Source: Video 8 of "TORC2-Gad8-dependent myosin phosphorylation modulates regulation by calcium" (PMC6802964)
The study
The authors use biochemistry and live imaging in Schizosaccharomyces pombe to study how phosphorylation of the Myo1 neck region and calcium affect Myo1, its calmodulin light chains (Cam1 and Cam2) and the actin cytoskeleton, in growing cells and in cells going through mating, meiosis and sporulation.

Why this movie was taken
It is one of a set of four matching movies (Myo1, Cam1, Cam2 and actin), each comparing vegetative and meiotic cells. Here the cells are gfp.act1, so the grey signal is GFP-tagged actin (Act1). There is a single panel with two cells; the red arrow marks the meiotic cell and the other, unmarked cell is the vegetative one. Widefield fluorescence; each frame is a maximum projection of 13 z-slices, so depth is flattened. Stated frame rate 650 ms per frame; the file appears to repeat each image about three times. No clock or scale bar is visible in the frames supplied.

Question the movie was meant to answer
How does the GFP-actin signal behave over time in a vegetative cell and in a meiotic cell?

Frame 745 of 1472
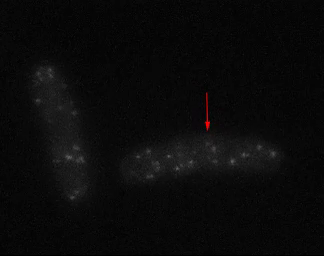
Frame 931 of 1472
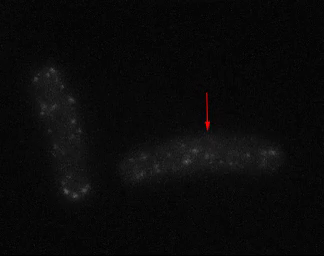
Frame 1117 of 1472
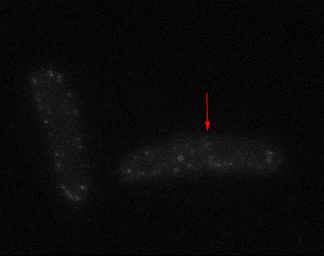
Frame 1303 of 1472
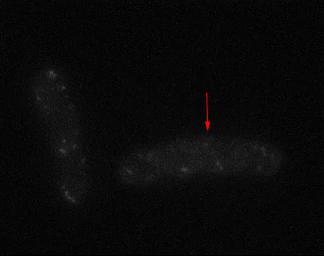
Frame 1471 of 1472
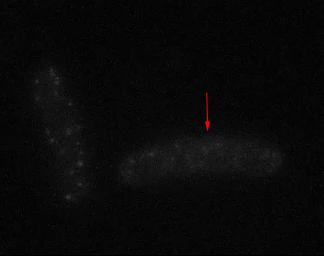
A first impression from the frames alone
One late meiotic focus holds the same place far longer than a typical meiotic focus. Seen: a focus sits at almost the same point in every sampled image from 1117 to 1387 (1117, 1135, 1177, 1219, 1261, 1303, 1345, 1387), dimming around 1219 and clear again by 1303-1345. The notes follow parts of this separately; joined, they span about 270 file frames (about 58 or 176 s), several times the roughly 25 images typical of early meiotic foci. Inference: this could be a third persistence class, such as a site that repeatedly renews actin, a structure at the spore's outer pole or ascus cortex, or an autofluorescent body. Recovery after dimming argues against an actin assembly that neither exchanges nor moves, but small focus changes could mimic it.

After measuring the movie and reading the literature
One long-lasting actin dot on a spore
In one spore-forming yeast cell an actin dot at the outer end of a spore stays put for at least a minute, fading and recovering once, but two other dots in the same cell last as long, and the paper already reports fixed dots lasting more than a minute.

When fission yeast make spores, their cortical actin spots become fixed and long lived. The first reader picked one late spot at the outer end of the spore nearest the vegetative cell and asked whether it is a third, more persistent class. It is a single focus in one ascus, one of three very long tracks among 428; no other movie of this kind is available.

The spot is real. It is in all eight sampled images and the kymograph between them, and can be followed through 153 consecutive images to the end of the file. The time bar in figure 8D agrees with 0.65 s per distinct image, so the reported window is about 58 s and the whole track at least 99 s. The position varies by less than 1 pixel SD, partly because the ascus drifts.

The dip is real too. Corrected for bleaching, amplitude falls from 2.3 to 0.7 and recovers to 1.7, while the spot widens slightly and shifts about 2 pixels and back. Other foci change little at that time. One fluctuating assembly and two close successive ones both fit; the projection cannot separate them.

The contrast was overstated. About 25 frames is typical of the vegetative cell; meiotic foci have a median of 69-81. Two early foci last as long, and 18 tracks reach 60 images. The spot stands out late because few foci are left.

I then asked whether long tracks mark reused sites. Two results pointed that way: all three longest tracks have two peaks, and time-shifted surrogates never gave a 450-frame track, although that test removes and cuts the long tracks. The controls went the other way. Double peaks also become common in other long tracks (5 of 15 at 60-79 images), and after a focus ends, a new one appears there 6-60 images later less often than at other places in use (0.36 against 0.45). Only gaps of a few images are enriched, as broken tracks would give. Cause and mechanism remain untested: there is no untagged ascus, pole marker or single-slice data.

The source paper states that meiotic foci are fixed and last more than a minute, and the left-border streak in figure 8D matches this focus in my rebuilt kymograph. A vegetative study shows that patch actin turns over within seconds, so one rise and fall is not surprising. Judgement: an example of the paper's own result; the third class is not supported.

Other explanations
1. Marked site that repeatedly renews actin. The test came out against it: new foci 6-60 images after an ending, within 3 px, at 0.36 of 399 endings, below 0.45 (0.41-0.50) for other places used at about the same time. Within 20 images 0.263 equals the null 0.264. Only very short gaps are enriched (5 images: 0.173 against 0.075, 0.054-0.102; 10 images: 0.213 against 0.147), which broken tracks would give. An earlier, looser null had suggested slight excess (0.26 against 0.18). For: the surrogate result. About 10%.
2. Close succession of two foci (inside the main account). For: trough, widening, shift. Against: tracker finds no gap at 1.5 px; surrogates rarely reach this length. About 35%.
3. Dimming by focus. Against: 13-slice projection, a neighbour about 10 px away brightens during the dip, and other foci change little. A local tilt is not excluded. About 15%.
4. Autofluorescent body. Against: the place is dark at about 740-960 and the spot rises and falls. Untagged control missing. About 3%.
5. Spindle pole body or other pole structure: no marker; it lies on the peripheral contour. About 5%.
6. Compression or display artefact: all images distinct, signal well above fit error. About 2%.

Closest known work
Nearest opened: PMC6802964 (source). Same cell, same fixed actin foci lasting more than 1 min; left over is one focus's single dim-and-recover episode, with no established cause. PMC6977972 (opened, passages): in vegetative fission yeast, patches last about 20 s while single molecules stay 1-2 s and photobleached spots recover within seconds; so a persistent spot that rises and falls need not be special, but spores were not tested in those passages. PMC5312105 (opened, actin passages): a meiotic actin ring at the forespore membrane edge, an earlier ring structure, not a spot on a formed spore. PMC6908435 (abstract only): endocytosis in two yeasts. Doyle et al. 2009 (Myo51 at the meiotic spindle pole body), cited in the strain table, was not found or opened.

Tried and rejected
Third persistence class: rejected (3 comparable tracks, 18 of 60 or more images). Site reuse: tested, not found beyond short gaps that look like broken tracks. Whole-ascus drift as cause: under 2 px. Step or splice near 1010: means flat. Cell-wide focus change at 1201: other foci change little. Tight linking (1 px) cuts this track into six pieces after 1015, and cuts other tracks too (longest left 354 file frames), so it does not decide. Occupancy: 25 places were at least 95% occupied in the first 270 file frames, 3 from 1051, so it stands out late because few remain; bleaching may contribute to the loss of detected foci.

